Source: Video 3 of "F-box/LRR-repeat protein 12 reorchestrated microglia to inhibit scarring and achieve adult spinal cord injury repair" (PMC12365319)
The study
The authors study FBXL12 in mice with a crushed spinal cord and in cultured mouse microglia (SIM-A9 line), changing its level or sequence and testing cell movement, shape, growth and secretion.

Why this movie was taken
It is one of four live-cell movies comparing wild-type microglia, microglia overexpressing normal FBXL12, microglia overexpressing mutant FBXL12, and microglia lacking FBXL12. This one is the mutant: cells carry a lentiviral FBXL12 with one amino acid changed (T128A), made to probe a predicted substrate-binding site. It is a single greyscale panel that looks like transmitted light, with no fluorescent colour visible. The printed clock runs from 0 to 58 min over 141 frames, so about 25 s per frame if evenly spaced. There is a scale bar, but its length is not stated. The imaging set-up is not described.

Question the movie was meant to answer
How do microglia overexpressing mutant FBXL12 move and change shape over about an hour, for comparison with the other three conditions?

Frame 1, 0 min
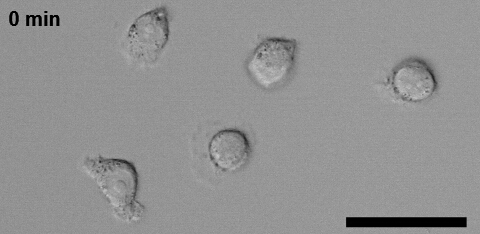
These are five separate mouse microglia (SIM-A9 line), the brain's resident macrophage type, carrying a lentiviral FBXL12 with threonine 128 changed to alanine. FBXL12 is known as an F-box protein, the part of an SCF ubiquitin ligase that selects which proteins get tagged, often for degradation. The mutation sits in a predicted substrate-binding site, so the experiment asks whether FBXL12's effect on shape and movement depends on gripping its targets. In microglia generally, branched actin pushes out thin lamellipodia and ruffles, adhesions hold them, and myosin II pulls the rear along; a change in ligase targets could alter any of these steps.

At the start the cells are mixed in state. Two are compact and round, yet not inert: the central one is ringed on one side by a faint, very thin skirt of spread membrane, and the one farthest from the group has a small ruffled tuft. The elongated cell opposite it bears ruffled protrusions at both ends, so it has no single clear front. The other two taper to a point, one with a thin fringe at its broad end, which suggests polarity. Dark granules are probably vesicles or lysosomes. One frame cannot show direction, speed or any mutant effect.

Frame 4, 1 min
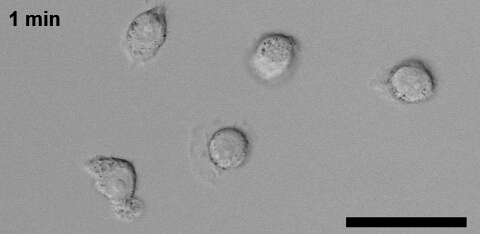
The microglia are mainly reworking their edges, and only one body clearly moves in this minute. The clearest change is in the tapered cell above the central round one. Its lower end draws in while its granules and body shift about an eighth of a diameter toward the opposite, sharp corner, which blunts, and the outline becomes shorter and rounder. Probably myosin II tension in the cortex is outpulling weak adhesions at the lower end; the softer edge could mean that part of the cell is lifting off the substrate, although a slight focus change would look similar.

The elongated cell pinches in beside one of its ruffled ends, leaving a granular lobe joined by a narrower neck, while its other end smooths to a taper. This looks like local contraction between two competing protrusions, and nothing here suggests division. The outermost round cell spreads its tuft slightly into a thin fan, probably by actin-driven protrusion, but its body does not follow. The central cell keeps its thin skirt, so that membrane is fairly stable on this timescale.

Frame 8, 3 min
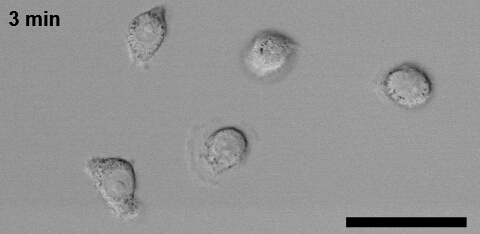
The central microglia is turning from a rounded cell with a passive-looking skirt into a polarised, spreading one. Its thin skirt persists and edges slightly outward, while the body loses its smooth curve on that side and granular cytoplasm pushes into the space behind it. Probably the skirt is an adhered lamella, and the cortex facing it has relaxed enough for the body to flow in.

The top tapered cell withdraws much of the thin fringe at its broad end, which narrows toward a blunt point while its nucleus stays put, so this is loss of spread membrane without travel. The elongated cell reverses its pinch: the neck widens and the granular lobe merges back into a continuous taper, which supports passing local contraction over division. The outermost cell draws its fan back to a short granular stub as its body shifts slightly toward it, so the protrusion may have held long enough to give some traction.

The cell above the central one stays rounded with a blurred rim, consistent with weak attachment, and a fine thread now extends from its corner, either a retraction fibre or a filopodium. No cell has yet migrated a full body length.

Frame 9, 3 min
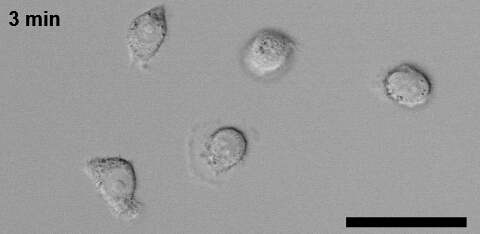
The microglia are still probing locally, with no cell body clearly travelling in this interval of under a minute. The outermost cell pushes a shallow, blunt point from its lower margin, away from its earlier fan, while the dark granules stay behind in the body. A granule-poor edge fits a small actin-driven ruffle, though a low bleb pushed out by internal pressure would look similar. The old fan stays faint and short, so this cell has not yet committed to one front.

The central cell keeps its skirt, but the body margin facing it becomes more ragged and its lower point rounds off instead of advancing. My earlier reading of a cell turning polarised, with its body flowing into the skirt, was therefore too strong; the skirt is holding, but the body is only shifting back and forth behind it. The cell above it rounds a little further, consistent with continued cortical tension and weak attachment. The two elongated cells hardly change.

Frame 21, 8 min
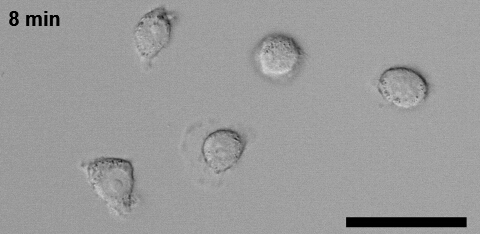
The microglia now make small net shifts, and not all the same way: three move toward one side and two toward the other, so stage drift cannot explain them all. The central cell's ragged margin smooths early, then its body creeps toward the skirt while the skirt's outer edge also advances. My last note, that the body only moves back and forth, was too cautious: this is slow, polarised displacement with a compact body, probably lamella traction plus cortical tension.

The cell above it rounds into a near-sphere and shifts about a quarter of its diameter toward its fine threads. These are probably still-anchored retraction fibres or filopodia, reeling in the body as the opposite side lets go. The outermost cell absorbs its stub and becomes a smooth oval displaced slightly that way.

The tapered cell at the top sprouts a ruffle beside its blunting tip by 7–8 min, likely fresh branched actin. The elongated cell's lower ruffled lobe shrinks, leaving it more triangular. Whether T128A limits spreading or travel needs the other movies.

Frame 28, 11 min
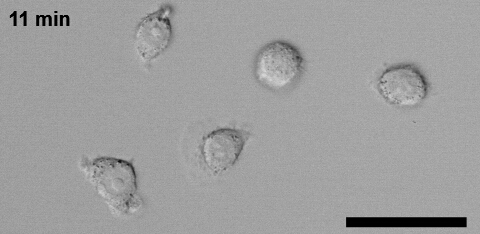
The central microglia now opens a second front instead of continuing toward its skirt. From about 10 min a thin pointed veil grows from the side opposite the skirt, probably by fresh actin polymerisation, drawing the round body into a teardrop, while the skirt fades and the body stays in place. My reading of steady polarised displacement therefore doesn't hold; two opposed protrusions may be competing.

The near-spherical cell slides about a fifth of its diameter, mostly by 10 min, then nearly stops. It moves across the line of its fine threads, not toward them, which weakens my reeling-in idea. A loosely held cell pivoting on tethers, perhaps nudged by flow, fits as well as active crawling.

The top cell's ruffle lifts into a refractile knob that swings toward its tip, probably an actin ruffle folding off the substrate, though a bleb is possible. The triangular cell's shrunken lower lobe swells and rounds again, so this protrusion is cycling without moving the body far.

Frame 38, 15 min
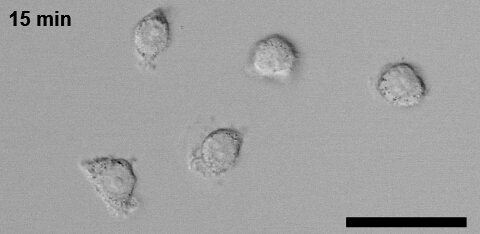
The central microglia abandons its newer front: the pointed veil shrinks back, while membrane on the original skirt side thickens into a granular, ruffled lobe by 15 min. The old skirt has mostly lost its smooth outline, so it may have partly folded into this lobe. The body barely moves, and the second front I described proved transient.

The near-spherical cell is no longer just a tethered ball. From 12 min it grows a corner, and by 13–14 min its lower margin is flat to concave between two points. This suggests adhesions pinning the corners with contractile cortex between them, although the out-of-focus rim hides any contact with the substrate. The body then shifts quickly away from that margin, as a partly released rear might, but flow remains possible.

The top cell's knob swings back and forth, then collapses into the tip while a fine granular tail lengthens opposite. The triangular cell reabsorbs its lower lobe and sharpens its opposite corner, again without travelling.

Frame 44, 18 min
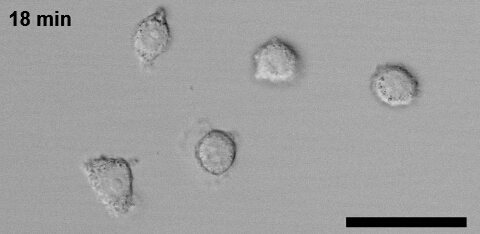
The microglia are mostly pulling in and rounding up over these three minutes, with retraction outpacing new protrusion. The central cell absorbs its ruffled lobe by about 17 min and withdraws the opposite corner, becoming a smooth, compact oval, probably through myosin-driven cortical tension after adhesions let go at both ends. Its whole body, inner granules included, shifts about an eighth of a diameter toward the skirt side as the corner goes, so this is true displacement and not only a lost outline. A faint, thin arc of skirt is visible again beyond the body, so my suggestion that the skirt had folded into the lobe now looks unlikely.

The outermost cell rounds and shifts about an eighth of its diameter toward its faint fringe, mainly at 16–17 min. A brief slip after adhesion release fits better than steady crawling.

The near-spherical cell keeps its flat margin, sharpens one corner and grows a small opposite point, supporting pinned corners under tension. The triangular cell blunts its sharp corner, while the top cell's tip narrows into a beak; neither travels far.

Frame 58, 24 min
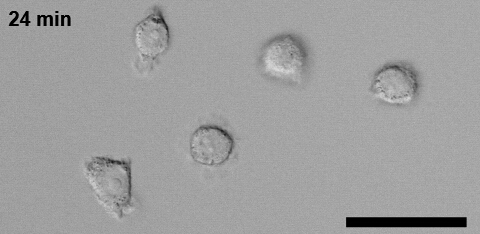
The microglia stay compact while protruding locally. The central cell keeps a smooth, round cortex yet glides about a fifth of its diameter toward the skirt side, mostly after 20 min. With no lobe or corner left to lose, this is real body displacement, so the skirt may carry traction. Faint membrane now shows on the opposite side too, and could be a second veil or material left behind.

The near-spherical cell swings down and back. It loses its flat margin and old corner by 20 min, slides away from that corner to a low point at about 21–22 min, where its edge sharpens as if it had settled on the substrate, then recoils upward by about a fifth of its diameter within two minutes. The recoil draws out a new tail-like point on the lower side it is leaving, so this is probably a fresh attachment stretched under tension, though its edge blurs again and pivoting or flow remains possible. My pinned corners were clearly short-lived.

The top cell's tail extends and broadens into a thin, fibrous fan as its beak shortens. Because the fan reaches beyond the earlier tip, active protrusion is likelier than stranded membrane. The triangular cell stays put, and the outermost grows only a small point.

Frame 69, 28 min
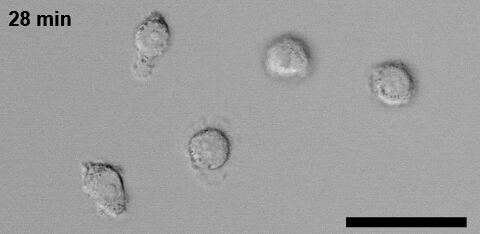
The triangular microglia makes the clearest move, losing one side and shifting its body. Through 26 min it mainly ruffles at its margins. At about 27 min, within roughly 25 s, it lets go of a corner and its lower ruffle, and the margin between them snaps into a smooth convex arc. Over the next minute the round, nucleus-like region moves away from the released corner while the opposite spiky corner persists. So abrupt a change fits adhesions releasing along this side under myosin tension, leaving that margin as a provisional rear.

The top cell's fan narrows into a granular lobe on a neck while its body barely moves, so the protrusion I favoured has not become a productive front. Its tip swells into a smooth knob at 25–26 min and then shrinks, which fits a bleb, though a folded ruffle is possible.

The near-spherical cell keeps its tail until about 27 min, then flattens that margin again, another short-lived attachment or protrusion. The central cell shifts only slightly, with thin membrane clearer on opposite sides, so the traction-bearing side remains unclear.

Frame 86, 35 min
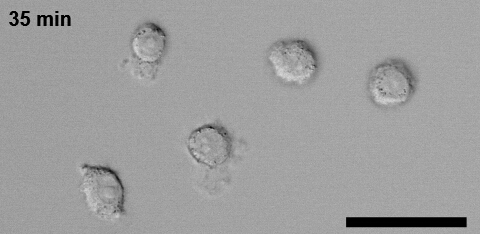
The top microglia now moves its body toward its lobe, by about a fifth of a body diameter. Its opposite beak shrinks from about 31 min and the neck shortens into a broad junction, while the lobe's far end stays roughly in place. An anchored front with a contracting rear fits, so I was too quick to call that protrusion unproductive. A small particle drifts past the cell; it may be debris, and I can't tell whether the beak shed it.

The central cell expands its lower membrane into a granular veil, probably through actin assembly, yet its body shifts slightly the other way. Protrusion and translocation are uncoupled here.

The near-spherical cell replaces its flat margin with a knobbly outline and shifts slightly around 34–35 min. Its sharper edge suggests it settled closer to the substrate, though flow or a pivot remains possible. The triangular cell fills in its ragged side and becomes more oval without travelling, so its provisional rear has not led to migration.

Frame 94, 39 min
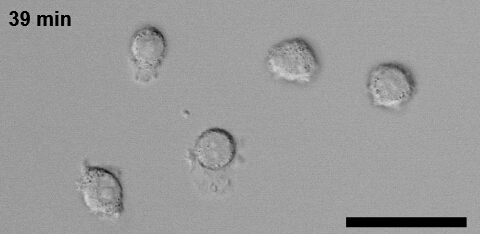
The central microglia pulls free on one side and slides toward its granular veil. Its body first draws into an egg with one pointed corner (about 37 min), then rounds up by 38 min and ends about a sixth of a diameter away from that corner, partly toward the veil. The veil's outer edge hardly moves, so the body is closing the gap to membrane already spread. Probably a rear adhesion let go under cortical tension; this tempers my reading of uncoupled protrusion and translocation, which may simply be separated in time. A ruffled tuft at the old corner could be residue or fresh actin. A small ring forms near the veil's outer edge at about 38 min and moves inward by 39 min, away from the edge where it arose. That path suggests a macropinosome, a fluid-filled vesicle closed off by membrane ruffles in macrophages (PMC9630563), though a cup that has not sealed would look alike.

The top cell creeps a little further toward its lobe, whose tip alternately tapers and blunts. The near-spherical cell flattens its lower margin again between two corners. The triangular cell sprouts spiky ruffles along its ragged side from 38 min, yet stays put.

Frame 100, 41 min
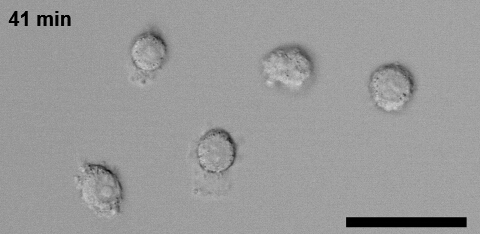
The near-spherical microglia stops behaving like a smooth, taut ball. From about 40 min it pushes out a blunt corner and a small basal knob, a cleft dents its opposite margin, and its body shifts about a fifth of its diameter toward the new corner. By 41 min the corner has rounded off while the knob and lumpy surface persist. Uneven cortical contraction that folds the surface, with local bleb-like bulging, would fit; large ruffles are an alternative. Because protrusion and displacement share a direction, crawling gains some support, though its blurred edge still allows rolling or flow.

The top cell contracts into a rounder body nearer its lobe, whose far end holds, extending the anchored-front pattern. The central cell loses the tuft at its old corner by about 40 min, so it was probably withdrawn membrane rather than lasting residue. The ring in its veil travels a little further toward the body, collapses to a small dark fleck and is gone by about 40 min. Inward travel and shrinkage favour a macropinosome, although an unsealed cup that reopened or a vesicle leaving focus would also vanish this fast. The outermost cell rounds up, and the triangular cell mainly shortens its corner spike.

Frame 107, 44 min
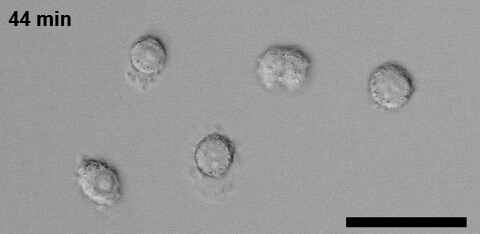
The triangular microglia moves its body toward its spiky corner by pulling in the opposite, lower end. Its nucleus-like region barely shifts until about 43 min, then moves about an eighth of a cell length by 44 min as the lower spike disappears, leaving faint material behind. Rear adhesion release followed by myosin-driven recoil fits this late step, so calling the cell stationary now holds only for earlier intervals.

The central cell glides about an eighth of its diameter toward its veil, while fine threads appear on the trailing side from 43 min, probably retraction fibres. The veil remodels from a granular, cornered sheet into a smoother arc, so it supports the body's advance without itself growing far.

The near-spherical cell absorbs its knob and folds its lower margin into two lobes around a notch, shifting slightly sideways. A loose particle drifts in a different direction at 42 min, weakly arguing against simple flow. The top cell creeps toward its persistent lobe; the outermost just smooths its lower edge.

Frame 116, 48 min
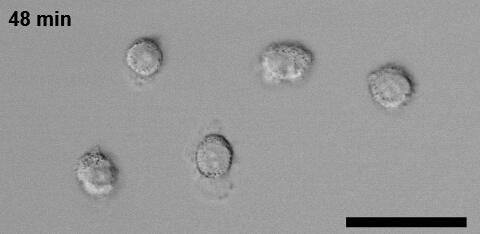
The triangular microglia gives up its elongated shape and rounds up as it moves. Its body shifts about a fifth of its diameter toward its granule-rich end, away from the lower end it had been withdrawing. The shift accumulates over several minutes, so my single late recoil was only part of it; sustained myosin contraction with stepwise adhesion loss fits better. Its nucleus-like region blurs as the outline shortens, probably because the cell is thickening. The old corner spike is lost, and a new fine point appears on the granule-rich side by 48 min, too late to have led the movement.

The top cell slides about an eighth of its diameter onto its lobe, which now shrinks to a small remnant. The formerly anchored front is being absorbed without visible renewal.

The near-spherical cell fills its notch by about 45 min, showing that the two lobes were a passing surface fold, not division, and later shifts slightly sideways. The central cell becomes a smooth oval and stalls despite keeping its veil, so spread membrane alone does not ensure travel.

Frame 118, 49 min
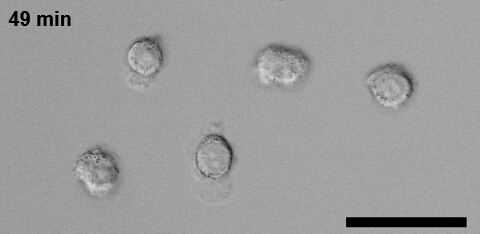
The top microglia rebuilds its front: the shrunken lobe spreads into a broader, thin fan while the body hardly moves, probably through fresh actin assembly. My last note had this front being absorbed without renewal, but it was only paused between cycles of body advance and protrusion.

The near-spherical cell jumps sideways by nearly a tenth of its diameter, mostly in the last half-minute. A stubby corner becomes distinct on its leading lower side as a notch re-forms beside it, and its granules shift inward from the upper rim. That pattern suggests the cell tilts or rolls as its cortex contracts; crawling remains possible, since the blurred edge hides its contacts.

The formerly triangular cell trades its single fine point for short ruffles around its granule-rich end, so that point was a brief probe. The central cell stays stalled, although its veil smooths and edges slightly outward and a small ruffled tuft sharpens opposite. Protrusion continues here without transport.

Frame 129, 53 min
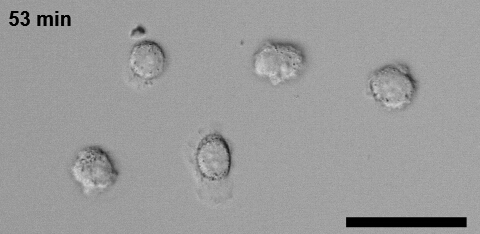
The microglia stay rounded while short protrusions turn over around them. The top cell brings its body about a tenth of a diameter closer to its fan, which shrinks to a granular remnant by 53 min, another turn of its protrude-then-advance cycle. Its rear tuft becomes a small knob at 52 min, then is gone, leaving a smooth rear and a separate dark body beyond it. The cell may have shed a membrane fragment, but other particles are drifting through, so passing debris is equally possible.

The formerly triangular cell shifts about a tenth of a diameter toward its granule-rich end as a point appears behind it from 52 min, probably a tethered tail, although a new protrusion is possible. The near-spherical cell loses its notch by 50 min, then turns lumpy and grows a basal knob, consistent with renewed cortical contraction or blebbing.

The central cell narrows and its veil becomes more cornered, with fringe along one flank, but its body barely travels. The outermost cell withdraws a corner, then ruffles around its rim.

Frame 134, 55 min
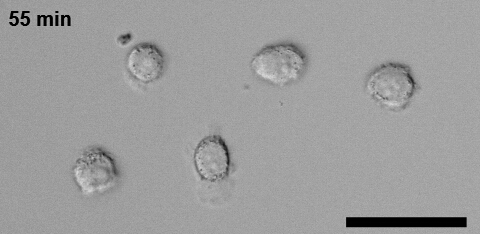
The microglia are mostly smoothing and tightening their surfaces, with little travel. The near-spherical cell absorbs its basal knob and lumps over about two minutes, becoming a taut oval that tapers on one side. This fits repeated folding or bulging of a contractile cortex rather than a lasting front. The formerly triangular cell loses its side corner by 55 min and shortens its point without advancing away from it. That weakens my tethered-tail reading; a brief protrusion is equally likely.

The top cell creeps just under a tenth of a diameter toward its fan, whose granular remnant thins into a smoother fringe, continuing its slow advance. The dark body beyond its rear turns and slides around the cell from about 55 min, so it isn't firmly attached, although its origin remains open.

The central cell rounds its veil's corners while its body barely moves, and the outermost absorbs most of its rim ruffles, keeping a small spike. Both cells probably remodel actin without enough directional traction to travel.

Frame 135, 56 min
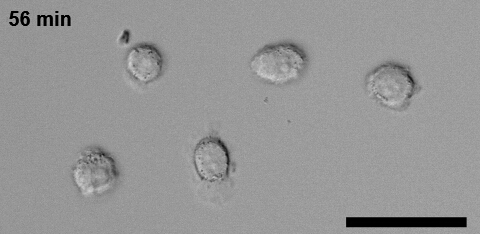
The microglia hold their positions in this short interval while their margins keep turning over, so actin remodelling again proceeds without visible transport. The outermost cell changes most: its small spike becomes a more distinct tuft, and its lower margin bulges into a thin, granule-poor lobe. This is probably fresh actin-driven ruffling, though a low bleb could look similar, and the body does not follow.

The central cell's veil becomes less evenly bounded and more pointed as membrane along its flank and opposite tuft stands out more clearly, so its spread edges are still dynamic without moving the body. The formerly triangular cell blunts its rear point further, again favouring a brief protrusion over a tether.

The near-spherical cell stays a smooth oval while loose particles change position nearby, weakly arguing against flow alone as the cause of its earlier shifts. The top cell pauses with a faint fan. The dark body beyond its rear rotates independently, supporting a detached fragment or debris.

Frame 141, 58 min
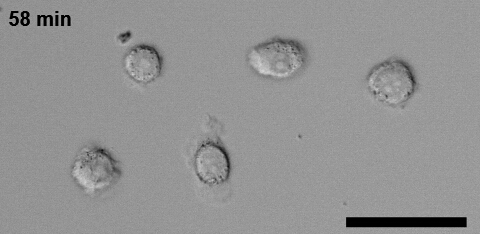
The central microglia builds a new protrusion on the side opposite its veil: its tuft lengthens steadily from about 57 min into a thin, granular fan reaching well past its earlier limit. Fresh actin assembly fits better than stranded membrane. Yet the body shortens and slips about a tenth of a diameter the other way, toward the veil, whose edge smooths and draws in slightly. Protrusion and travel are again opposed, so the cell still lacks one dominant front.

The near-spherical cell bulges at a lower corner, reabsorbs it by 58 min, and gains a smooth, granule-poor cap at its tapered end, probably a bleb or cortical contraction pushing granules back. It shifts slightly while nearby particles drift differently, again weakly against simple flow. The outermost cell withdraws its lobe and tuft.

The movie ends with all five cells rounded, including those that began elongated, and still remodelling their edges with limited net travel. Whether T128A causes this needs the other conditions.

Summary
These microglia continually build and lose thin protrusions around compact bodies. Probably actin pushes out the veils, adhesions hold some of them, and myosin tension pulls the body when one side lets go. At 0 min three cells taper or are elongated. The central cell moves its body toward its skirt in bouts, by nearly half a diameter by 24 min; meanwhile it opens an opposite front at 10–11 min, which shrinks by 15 min and is fully withdrawn by 18 min. It later advances toward a lower veil (37–44 min), forms a ring there at 38 min that moves inward and vanishes, stalls, then extends an opposite fan at 57–58 min. The top cell trades its upper beak for a lower lobe and follows it from about 31 min, through cycles of spreading and advance. The lower elongated cell abruptly releases one side at 27 min, then rounds up while shifting at 43–48 min. The near-spherical cell folds and bulges, wanders about half a diameter by 30–39 min, then returns near its start. The outermost cell makes most of its shift by about 18–20 min. By 58 min all five are compact, round to oval.

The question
The movie answers the descriptive question for five cells. T128A-overexpressing microglia remodel their edges within minutes but travel little: net displacement over 58 min is roughly 0.4 to 0.8 body diameter in four cells and about a seventh in the near-spherical one. Their steps are uncorrelated and come at different times, so stage drift is not the cause. Over the first 30 min these cells move about 0.1–0.5 diameter. The companion movies overlap: about 0.1–0.65 in wild type and 0.2–0.5 without FBXL12. With normal FBXL12 overexpressed, two of four cells stay almost in place, one shifts by under a diameter, and a round one crosses the field and leaves by about 22 min; a nearby particle moves similarly, so it may be drifting and not crawling. With four to six cells per condition, one movie each, and some clumped, these movies alone do not show that the mutation limits movement or promotes rounding. Unknown scale-bar length prevents absolute speeds.

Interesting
First, spread membrane doesn't ensure travel: the central cell stalls at 44–49 min despite its veil, while the top cell follows its lobe. Adhesion strength or myosin coupling may differ. The pattern is clear, the cause uncertain; image paxillin, F-actin and myosin with traction-force microscopy.

Second, the near-spherical cell makes excursions with almost no net travel, its surface lumpy at 35 min, notched at 44 min and capped at 58 min. This may be cortical contraction in a weakly attached cell, with moderate confidence; rolling and flow remain possible. Test with membrane and cortex markers, interference reflection microscopy, stronger coating and myosin inhibition.

Third, all initially tapered cells become compact. This is not special to the mutant: two tapered cells without FBXL12 also round up within about 25 min, and a tapered wild-type cell withdraws its spikes and becomes oval. Shared causes such as weakening adhesion or imaging stress are therefore plausible. One cell without FBXL12 spreads again by 47–60 min, which no cell here does clearly, but a single cell proves little. Compare more cells at varied light doses, checking viability and FBXL12 levels, and follow them for longer.

